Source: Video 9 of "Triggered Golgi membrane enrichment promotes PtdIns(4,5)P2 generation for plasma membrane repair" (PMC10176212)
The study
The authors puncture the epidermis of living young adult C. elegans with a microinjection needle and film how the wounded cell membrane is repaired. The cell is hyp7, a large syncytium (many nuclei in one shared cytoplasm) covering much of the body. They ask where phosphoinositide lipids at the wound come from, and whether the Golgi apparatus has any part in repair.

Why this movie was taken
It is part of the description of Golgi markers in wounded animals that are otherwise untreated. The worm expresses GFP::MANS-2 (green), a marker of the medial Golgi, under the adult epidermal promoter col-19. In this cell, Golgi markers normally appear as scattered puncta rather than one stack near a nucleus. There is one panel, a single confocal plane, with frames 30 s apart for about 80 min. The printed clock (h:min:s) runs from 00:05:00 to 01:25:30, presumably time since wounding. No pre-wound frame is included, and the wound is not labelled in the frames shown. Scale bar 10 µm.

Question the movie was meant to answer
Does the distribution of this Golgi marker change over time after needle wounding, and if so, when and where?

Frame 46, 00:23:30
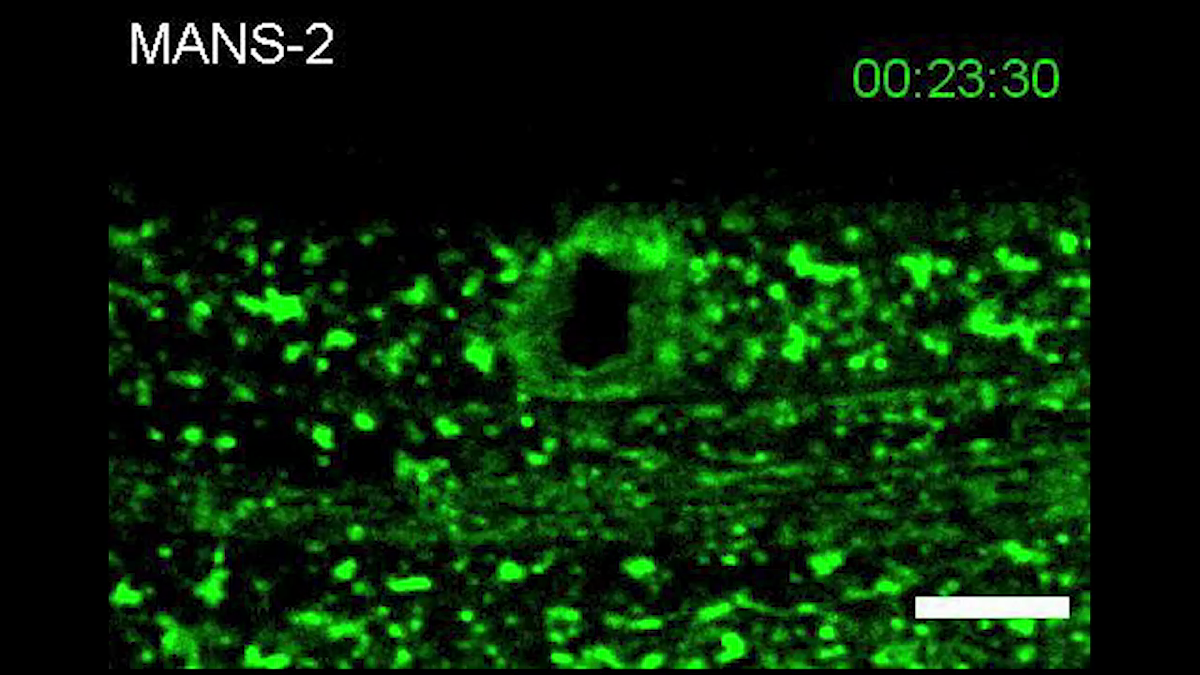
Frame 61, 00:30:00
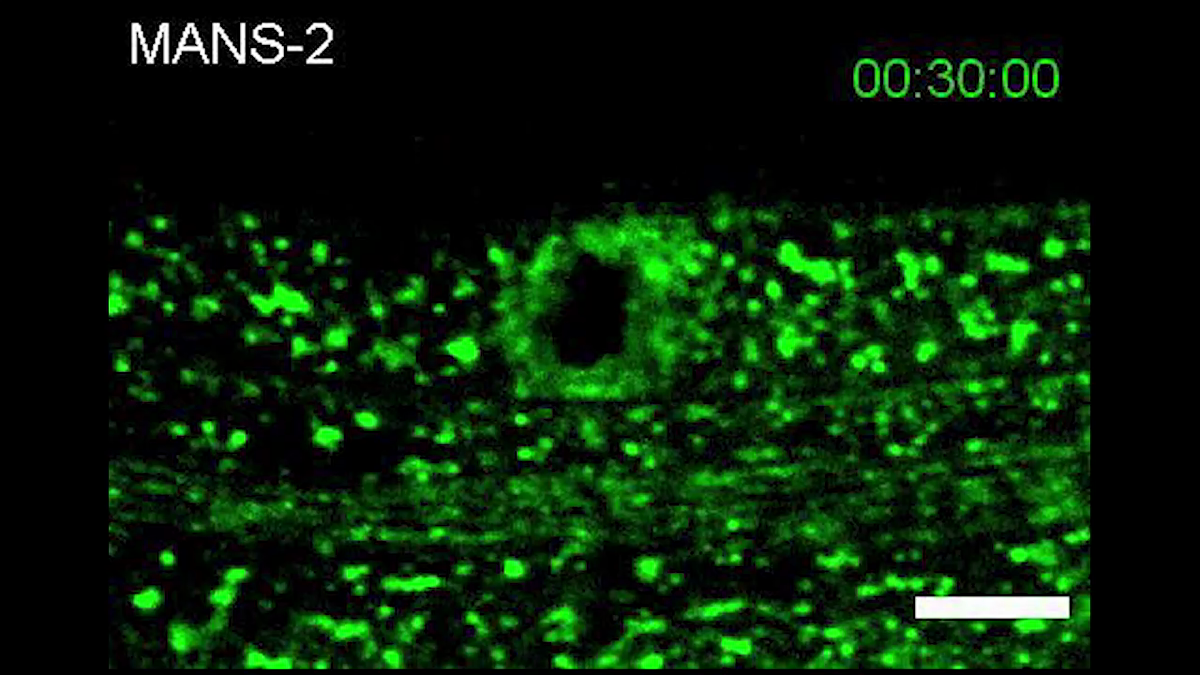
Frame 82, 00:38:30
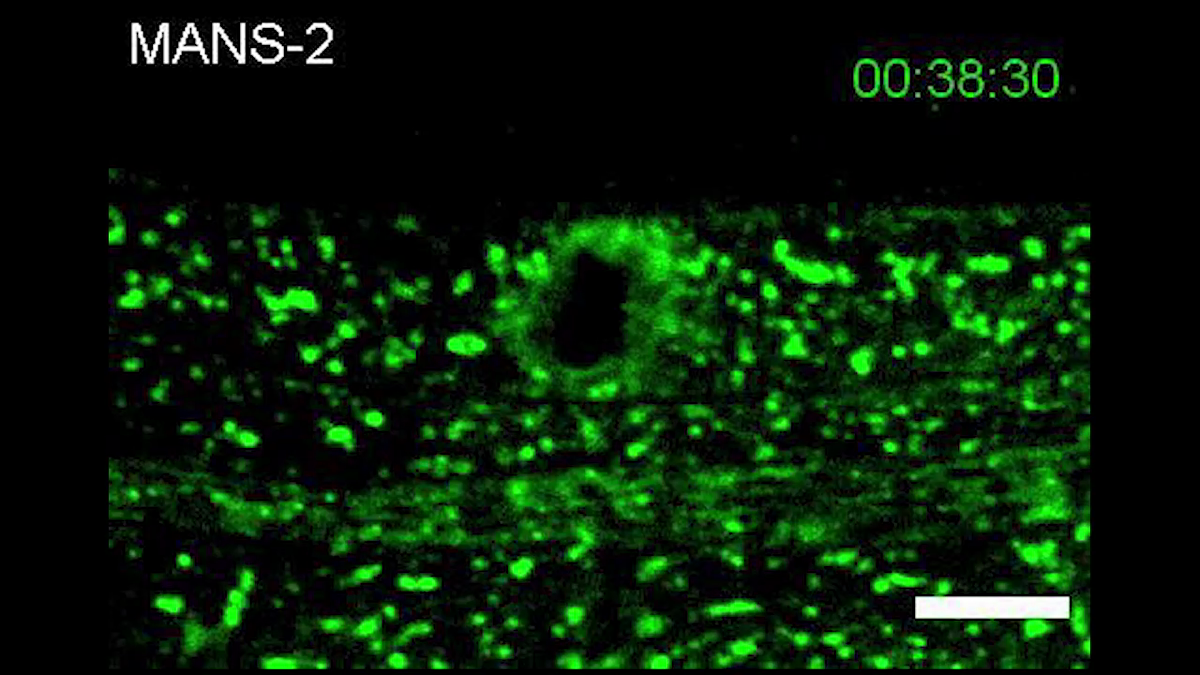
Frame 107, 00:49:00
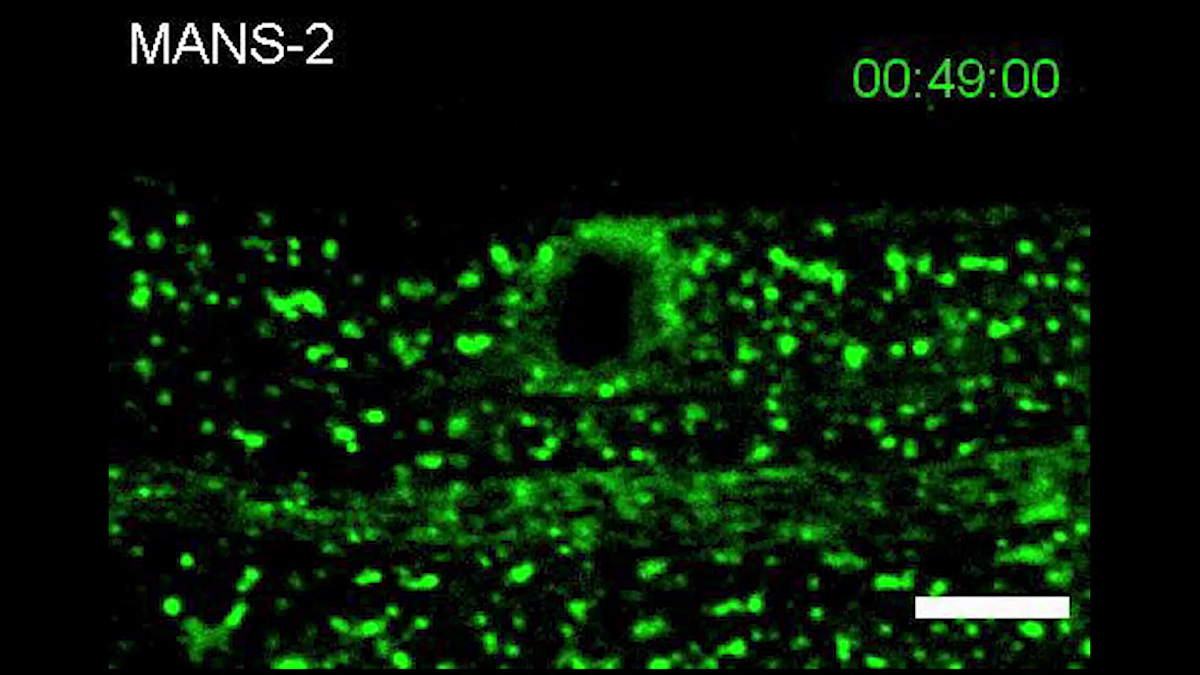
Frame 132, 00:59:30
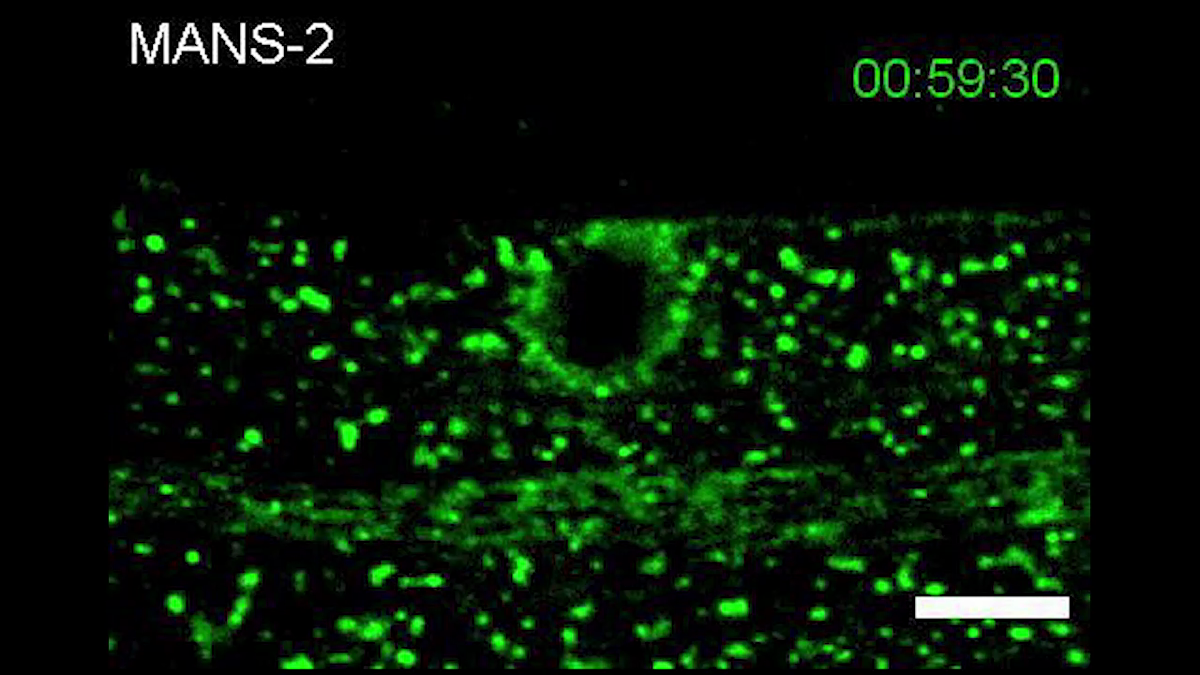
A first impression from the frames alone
The opening stops narrowing, then enlarges and rounds up while its Golgi ring becomes more distinct. Seen: the gap starts angular, narrows to about 4.5 by 7 µm by 23.5 min, stalls, then grows to a nearly circular 7 by 8 µm by the end. Faint haze inside the belt disappears while the belt itself moves little. Inference: the inner zone may lose cytoplasm or an actin-rich rim, or the wound may be pulled open by isotropic tension. A strong Golgi ring is therefore not sufficient for the gap to shrink. Alternatively the thin inner layer bleaches below visibility, or the plane now cuts a wider part of the opening.

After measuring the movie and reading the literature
Wound "re-opening" may be mostly fading haze
In one film of a wounded worm skin cell the dark hole in the Golgi label stops narrowing, then looks wider and rounder, but fading of the faint haze at its edge could account for half or more of the widening by most of our estimates, so the film does not show that the wound itself re-opens.

The decisive tests cannot be run: this movie has no membrane marker, no z-stack and no unclipped intensities, and it shows one wound.

What is seen is real on the screen. The Golgi-free gap narrows from about 33 to 25 µm2 by roughly 20 min, stalls, grows from about 30 min to about 40 µm2 by 66 min, then plateaus, and becomes rounder. The ring also looks more distinct, because haze across the tissue falls from a median of 58 to about 4 grey levels and is clipped to black while the belt keeps its brightness.

I asked how far fading alone would move the edge. Giving an earlier frame the later grey-level distribution, with no geometry change, produced more than half of the growth in 19 of 21 settings and most of the rounding. Using five separate reference regions, it did so in 73 of 90 settings at a fixed level and 66 of 90 for a belt-scaled edge. These are settings of one wound, not independent wounds.

The evidence is not one-sided. The answer depends on where fading is measured: references left of the wound leave much of the growth unexplained, while upper-right references over-predict it. Edges scaled to the belt or tissue still grow, as do five of six rank contours, and all four sides move outward. An added real shift of about 0.3 µm fits the 60-70 min areas. I therefore put fading as the main cause at 0.6, and a small real retreat as a contributor at 0.45.

Re-opening by tension has no support here. The belt does not stay still: its enclosed area rises to about 85 µm2, then contracts to about 66. In other movies 0 of 3 measurable wounds widen overall, although V2 shows a small late rise; 2 of 3 show a stall or strong slowing. Those movies use other markers and do not fade alike, so they are not a test of fading. In V10 lipid lies inside the TGN belt at early times (by eye), so a Golgi-free gap need not be the membrane hole.

The source figures show a MANS-2 dark centre at 1 h that is mostly filled by 3 h in some animals, and quantify intensity rather than gap size. The nearest paper, PMC13762749, reports gradual repair of large wounds over hours, so an open wound at 85 min is ordinary.

Seen: the apparent widening. Untested: bleaching versus clearance, focus, tension and actin. The conclusion that a strong Golgi ring is insufficient for closure should not rest on this movie.

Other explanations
1) Real outward retreat or clearance of MANS-2-bearing inner cytoplasm, about 0.3 µm, on top of fading: about 0.45 that some exists; about 0.25 that it is the main cause. For: growth left over after the null at 60-75 min with the pooled, left and ring references; scaled edges grow. Against: right and upper-right references leave little or nothing; near optical resolution; n = 1.
2) Focal-plane shift cutting a wider part of the opening: about 0.1 as the main cause, 0.25 as a contributor. For: single plane; fine detail relative to mean rises 0.20 to 0.58 (haze loss alone also does this) and a one-frame intensity jump at 60 min. Against: growth is gradual. Not testable without z.
3) The membrane opening itself is pulled wider by tension: about 0.05. Against: belt contracts after about 65 min; no net widening in 0 of 3 other movies. No tension or membrane marker here, so untested.
4) Loss of an actin-rich inner rim: untested; actin is not labelled.
5) Segmentation error alone: unlikely. The visible change is clear by eye and the belt-scaled measure finds large shrinkage in V10 and V2.

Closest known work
Nearest: PMC13762749 (opened, passages), same group and wound model. It measures wound diameter with needle wounds, reports membrane tension recovery at wounds, MANS-2 recruitment, and gradual barrier recovery (dextran still enters at 10 min-3 h, rarely by 6 h). Same: large wounds close slowly, so an open gap at 85 min is ordinary. It also cites tetraspanin rings limiting wound expansion and edge retraction. Differs: I found no wild-type late widening in the passages read.
PMC10176212 (source; passages): Golgi enrichment and eventual PH coverage, no MANS-2 gap kinetics found.
PMC7043892 (opened, passages): EB1 and actin ring closure has two phases, the EB1 one almost 10 times slower after the first; similar slowing, but laser wounds and other markers.
PMC7855202 (opened, passages): review of actin ring closure.
PMC10864233 (opened, passages): Golgi review; nothing on gap size in the passages shown.
Left as new: only the late widening of the MANS-2-free gap in one movie, which is not separated from fading.

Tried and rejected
Fixed-threshold area alone: confounded by haze loss and leaks to background late. Rim-zone intensity: circular. Pooled reference region as the only null: too optimistic, replaced by five regions, which lowered the probability. Using V10, V2 and V6 as a fading control: they do not fade alike, so they cannot test it. Absolute drift correction: gap-centred coordinates used instead. V3: irregular gap, viewed only. Literature search on wound expansion: nothing relevant.

